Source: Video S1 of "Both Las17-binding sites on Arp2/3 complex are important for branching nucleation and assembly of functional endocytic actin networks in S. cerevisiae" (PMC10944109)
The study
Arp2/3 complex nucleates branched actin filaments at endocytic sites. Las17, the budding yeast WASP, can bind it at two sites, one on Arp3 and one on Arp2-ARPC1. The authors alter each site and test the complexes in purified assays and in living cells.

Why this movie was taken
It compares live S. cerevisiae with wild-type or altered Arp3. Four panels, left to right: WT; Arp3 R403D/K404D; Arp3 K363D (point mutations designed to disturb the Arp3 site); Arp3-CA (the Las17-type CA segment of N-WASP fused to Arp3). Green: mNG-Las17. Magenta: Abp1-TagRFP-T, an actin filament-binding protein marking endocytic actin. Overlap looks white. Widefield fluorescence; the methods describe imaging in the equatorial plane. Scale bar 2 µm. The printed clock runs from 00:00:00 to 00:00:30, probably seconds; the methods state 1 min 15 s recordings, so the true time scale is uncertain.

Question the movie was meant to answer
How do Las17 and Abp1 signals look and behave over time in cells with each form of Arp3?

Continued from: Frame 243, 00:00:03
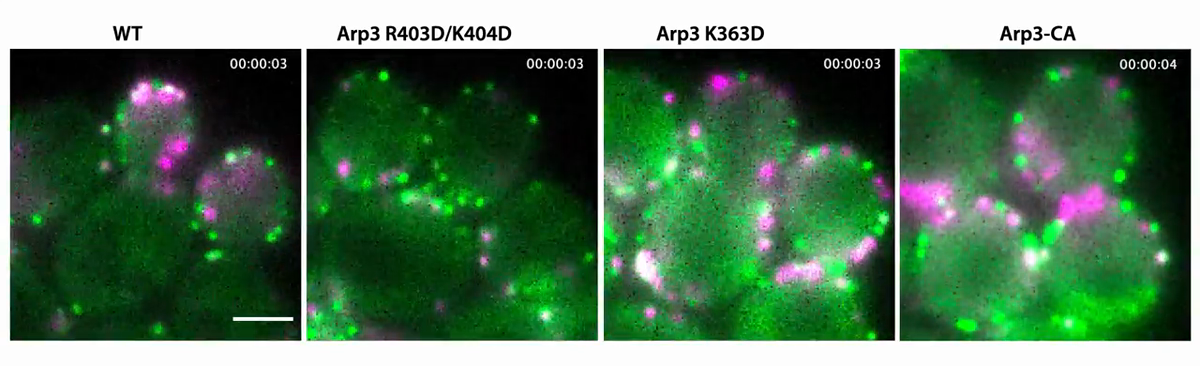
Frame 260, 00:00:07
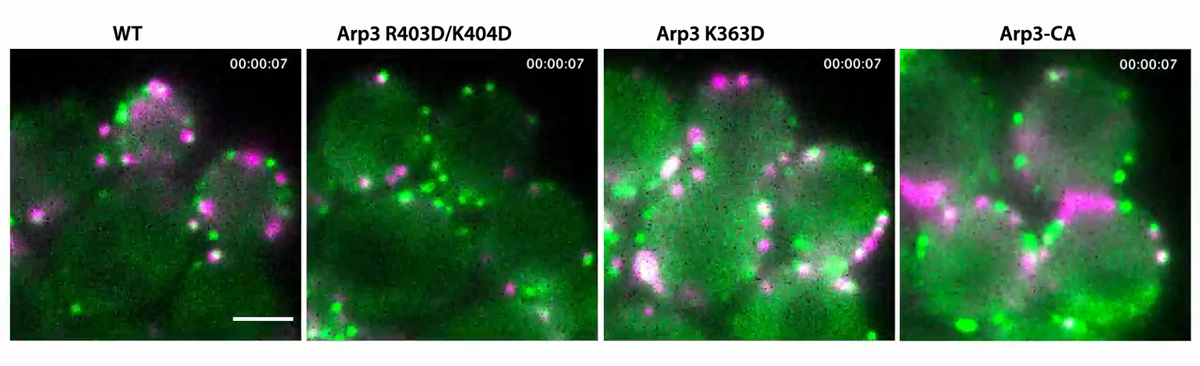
Wild-type sites again convert Las17 into short actin bursts; this is still a replay, so it adds detail rather than new support. At the upper bud's base, two Abp1 patches converge into one, which then shrinks away over the rest of the interval, slower than the abrupt clearance just described. On the neighbouring bud's inner flank, an Abp1-only patch vanishes before the Las17 spot just above it gains strong Abp1, so this is probably a second site firing rather than renewed actin at the first. A waiting Las17 spot nearby has not yet fired. Below it, Abp1 lies beside Las17 and then largely overlaps it again, as expected for two adjacent sites rather than one site's actin moving steadily inward.

In R403D/K404D, the upper-left cell's tip site gains Abp1 while central Las17 spots wait. In K363D, the elongated lower mass resolves into separate sites, some Las17-rich. Arp3-CA's upper mass fades, but those by the lower cells persist.

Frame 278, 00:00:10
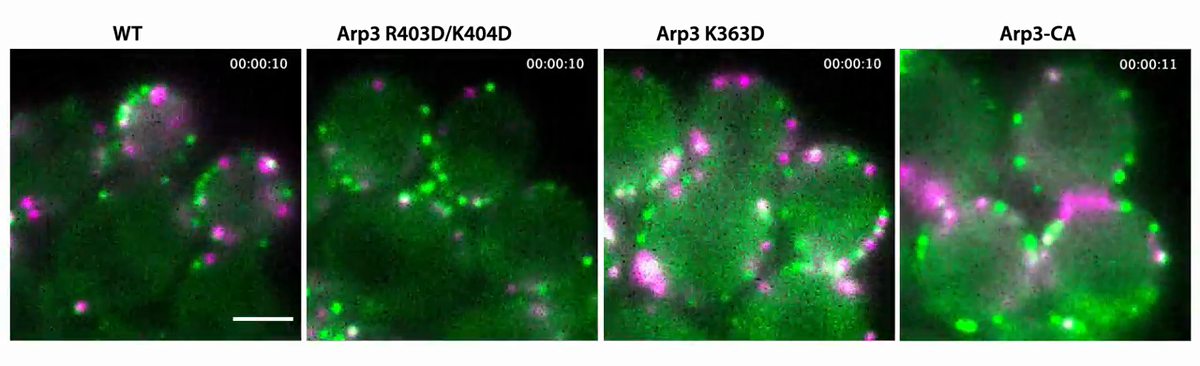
Wild-type sites switch on actin quickly after waits of varying length; this is still the replay, so it refines timing without adding independent support. Below the neighbouring bud, the overlapping site loses Las17 early, while its Abp1 shrinks over the remaining interval. The Las17 spot that was waiting just above then gains Abp1 and reaches strong overlap. On the upper bud's inner-facing flank, a faint site builds strong Abp1 that then disperses to haze, yet the Las17 spot beside it stays unfired. Firing therefore probably depends on each site's own readiness; in other work, productive actin starts once Las17 reaches a threshold amount (PMC5559269). Las17 meanwhile lines the neighbouring bud's inner flank.

In R403D/K404D, tip sites on both upper cells hand over from Las17 to Abp1, so contact-site waiting is not strain-wide. In K363D, the large lower mass loses Las17 but keeps Abp1. Arp3-CA's broad masses change shape without clearing, while waiting Las17 between the lower cells gains Abp1.

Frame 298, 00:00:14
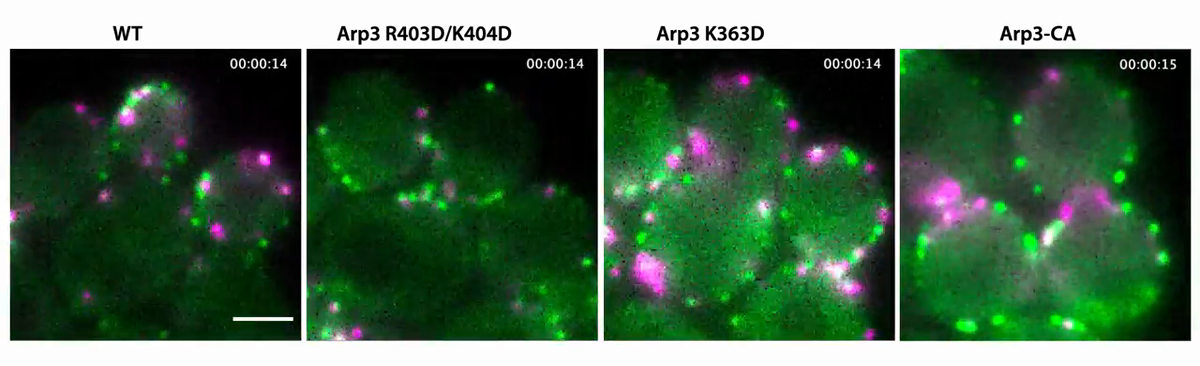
Arp3-CA cells are dismantling one stretch of actin while holding the rest, so sites within a broad mass appear to behave separately. This is still the replay, so it adds detail only. On the lower-right cell, the outer part of the Abp1 arc loosens to haze within about two clock units, while a compact patch at its inner end persists. Bleaching would not spare that neighbour. The arc had stayed dense since the start, whereas a wild-type Abp1 patch typically lasts about four clock units, so it was long-lived even though its break-up, once begun, was quick. Beside it, the elongated Las17 site strengthens in Abp1 only at its lower end, so it probably contains several sites. Nearby Las17-only spots stay fixed, apparently waiting.

In wild type, the upper bud's Las17 arc passes into overlap and then becomes Abp1-rich at its lower end.

In R403D/K404D, the column between the upper cells gains Abp1 as Las17 falls at some sites, while flank spots wait. In K363D, one tip patch disappears and the lower mass persists.

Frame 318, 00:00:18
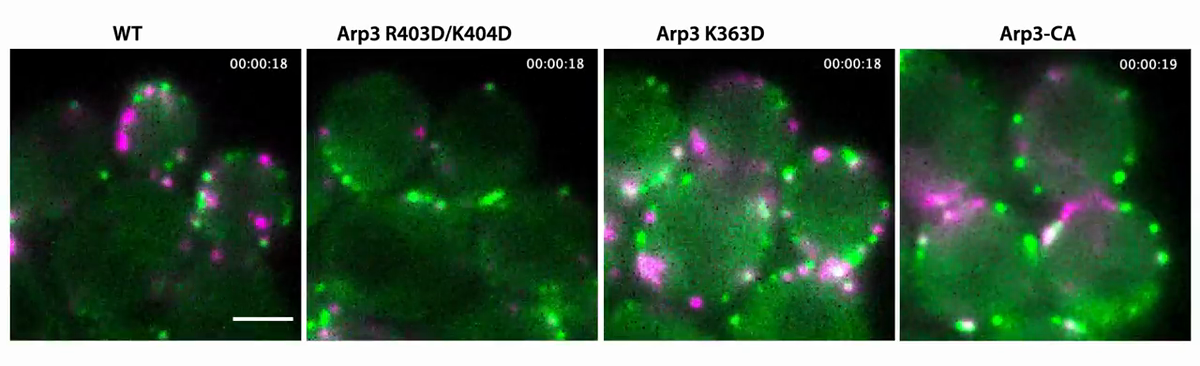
Wild-type buds are separating actin from nucleator and, at one site, apparently carrying it inward. On the neighbouring bud, an Abp1 patch holds at the flank facing away from the upper bud, blurs briefly, then reappears as a compact, bright patch progressively deeper inside. This fits a released vesicle still carrying its actin and crossing the focal plane, though a second patch entering focus could look the same. Detachment therefore need not trigger the prompt clearance I proposed earlier. The Abp1 patch below this bud's inner flank shrinks away over more than half the interval. On the upper bud, Las17 leaves two sites in the first half, while their Abp1 stays strong at the cortex.

In R403D/K404D, Abp1 beside the central Las17 row persists until late and then vanishes, while Las17 stays, so waiting sites and actin may be adjacent. K363D's lower mass shrinks slightly. Arp3-CA's masses rearrange into streaks without a clear net loss of Abp1, while waiting Las17 on the lower-left cell gains Abp1. All of this is still the replay.

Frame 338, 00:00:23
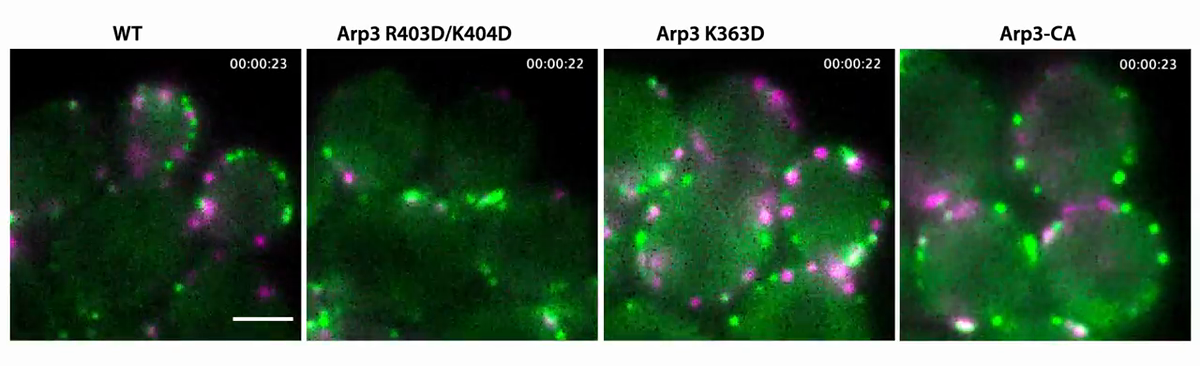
Wild-type actin networks are ending in different ways even on one bud; this is still the replay, so it adds detail only. On the upper bud's outer flank, one Abp1 patch shrinks in place, while its neighbour stays compact as it moves toward the neck and then quickly becomes haze, probably late disassembly or departure from focus. The opposite flank steadily loads Las17. On the neighbouring bud's inner flank, Abp1 beside the middle Las17 site fades before new Abp1 builds on that Las17 and then extends inward, so actin can follow closely at one stretch of cortex from separate starts. On its outer side, a lower overlapping site becomes Abp1-only, as the deeper patch merges with it or disappears.

In R403D/K404D, the upper-right cell's tip site hands over gradually, while one on the upper-left flank does so faster; the lower Las17 row mostly waits. K363D's lower mass breaks up progressively. Arp3-CA's left mass condenses into smaller patches while most cortical Las17 stays fixed, so actin rearranges without comparable Las17 turnover.

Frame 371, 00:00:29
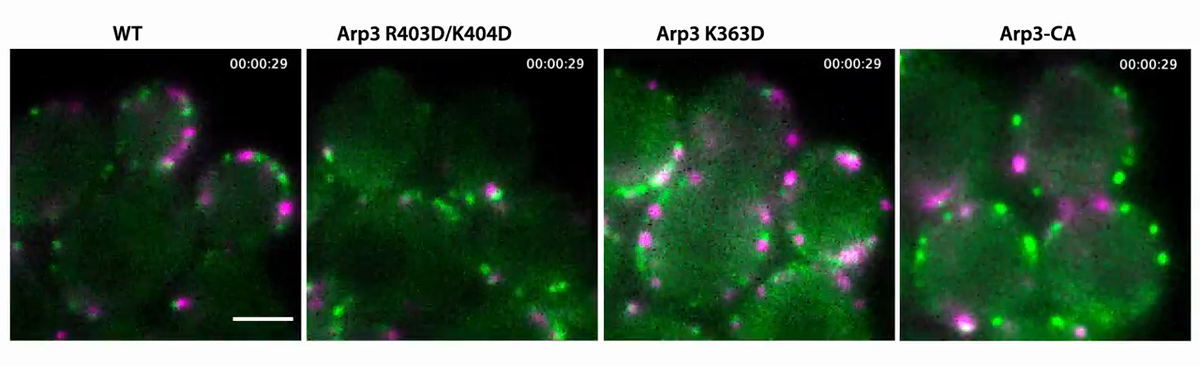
Wild-type sites build actin for several clock units while Las17 is still present, then lose Las17 abruptly; this is still the replay, so it adds detail only. On the neighbouring bud's outer flank, Abp1 rises slowly over Las17, which largely disappears within about one unit as Abp1 peaks. At that bud's tip, firing passes from one spot to the next, perhaps reflecting the order of Las17 arrival. The upper bud's newly loaded flank fires late, while the inner-flank Abp1 cluster quickly becomes haze. In the cell below that bud, one overlapping site fades as Abp1 builds at another just beneath it.

In Arp3-CA, the waiting spot on the upper cell gains strong Abp1 within two to three units, but its Las17 trails away over about four, slower than the sharp wild-type loss, and its Abp1 stays bright to the end. The spot above has not fired. Both long waiting and sluggish release of Las17 may therefore distinguish these sites.

In R403D/K404D, the lower row's right end gains Abp1 gradually. In K363D, the tip patch shifts toward Abp1 without clearing.

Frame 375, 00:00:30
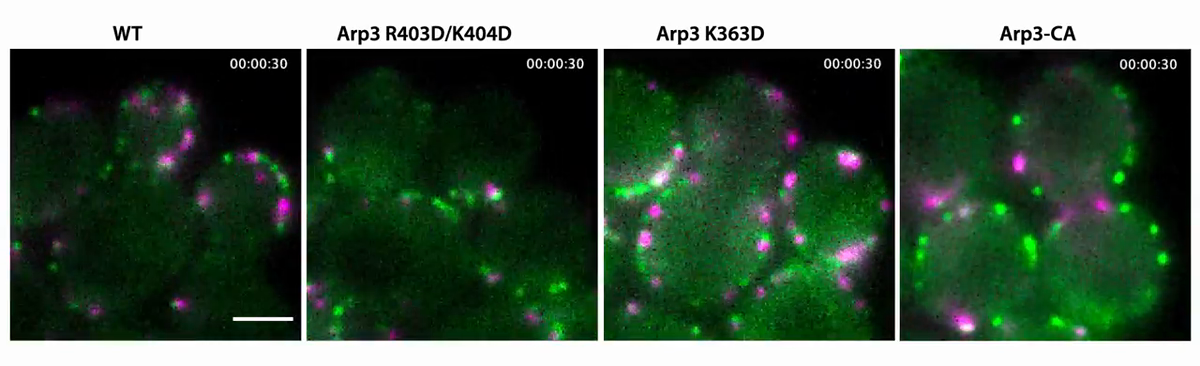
Endocytic sites in the mutant strains mostly hold their stage, because about one clock unit is shorter than the build-up and handover seen earlier; this is still the replay. In K363D, a Las17 spot and an Abp1 patch on the large cell's right flank stay paired. They lie side by side along the cortex rather than one inside the other, so they are probably neighbouring sites at different stages, not one site's actin moving inward. The flank Abp1 patches neither grow nor clear, showing only that they outlast this interval.

Wild-type buds change most, but only at the last step. Las17 at the upper bud's base comes to overlap Abp1, as expected for a site starting actin, and the outer Abp1 arc separates into distinct patches. With no later frame, focus or noise could explain part of this.

In R403D/K404D, the lower row's right-hand site keeps its overlap. Arp3-CA's cortical Las17 and compact upper-cell Abp1 patch stay fixed, but so brief a hold does not show slow turnover.

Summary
Yeast endocytic sites turn nucleator into a brief actin network: Las17 gathers at the cortex, Abp1 joins as branched actin forms, Las17 leaves, and the network is dismantled. Wild-type buds ran this sequence at many unsynchronised sites. The upper bud's outer flank was Las17-rich at 00:10 and carried two strong Abp1 patches at 00:18; other stretches reloaded Las17 from 00:22.

Both point mutants also completed handovers. In R403D/K404D, Las17 stayed along the contact between upper and lower cells from 00:00 to 00:45, through changing spots, and some sites fired late, around 00:28 and 00:44. In K363D, a large Abp1 mass outlasted Las17 from about 00:10 to 00:18, then broke up by 00:22.

Arp3-CA held many Las17 spots in place for the whole recording and kept broad Abp1 masses at cell junctions; their apparent dimming was mostly bleaching. Some sites kept actin and Las17 together for 17 to 20 clock units, and one lost Abp1 around 00:12 but kept Las17. The clocks reached 00:44–00:45, then the movie replayed to 00:30, so the replay is not independent evidence.

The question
Partly. Every strain recruits Las17, assembles Abp1 at some Las17 sites and completes handovers, so no alteration blocks actin assembly. Automatic spot tracking gives approximate values. About 3% of wild-type Las17 spots lasted another 20 clock units, and Abp1 patches typically lasted about four; a second wild-type field in the companion cell movie gave nearly the same. R403D/K404D had near-normal Abp1 and somewhat longer Las17 (about 5% lasting 20 units), so its Las17-rich contacts probably reflect repeated recruitment as well as late firing. K363D is not simply nearest wild type: 35–45% of its Abp1 patches lasted another five units, against 10–15% in wild type, though crowding may inflate this. Arp3-CA differs most, with about 60% of Las17 spots lasting 20 units. Persistent Las17 also appears with Arp2-CA and one ARPC1 mutant in the companion movie, so it is not unique to altering Arp3. One field per strain, crowding, focus and steady bleaching to about a third to a half prevent a firm ranking. Las17 lasts about 30 s in other wild-type cells (PMC10011730), so a clock unit is probably longer than one second.

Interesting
1. Arp3-CA sites seem to fail at both ends of the sequence. Two Las17 spots on the upper cell's right edge waited until about 00:36–00:40 before gaining Abp1, and others overlapped actin for 17 units or more before Las17 left. In the companion bead movie, Arp3-CA grows radial filaments without a tail, as beads lacking the complex do more weakly, so productive branching may be poor. Confident about the fixed Las17, less about the cause. Test: photobleach single Las17 spots to separate retention from exchange, with Sla1 to score internalization.

2. One Arp3-CA site on the lower-left cell's edge gained and lost Abp1 twice (about 00:15–00:25 and 00:36–00:44) over lasting Las17. Actin may restart where the membrane has not been internalized, though adjacent sites would look alike. Moderate to low confidence. Test: fast three-dimensional imaging of isolated sites with a coat marker.

3. The two point mutants may differ in kind. In purified bead assays from the same study, R403D/K404D builds loose, splayed networks while K363D keeps compact tails, yet here K363D has the longer-lived Abp1. Low confidence, because crowding could mimic this. Test: track isolated patches in many staged cells of both strains.

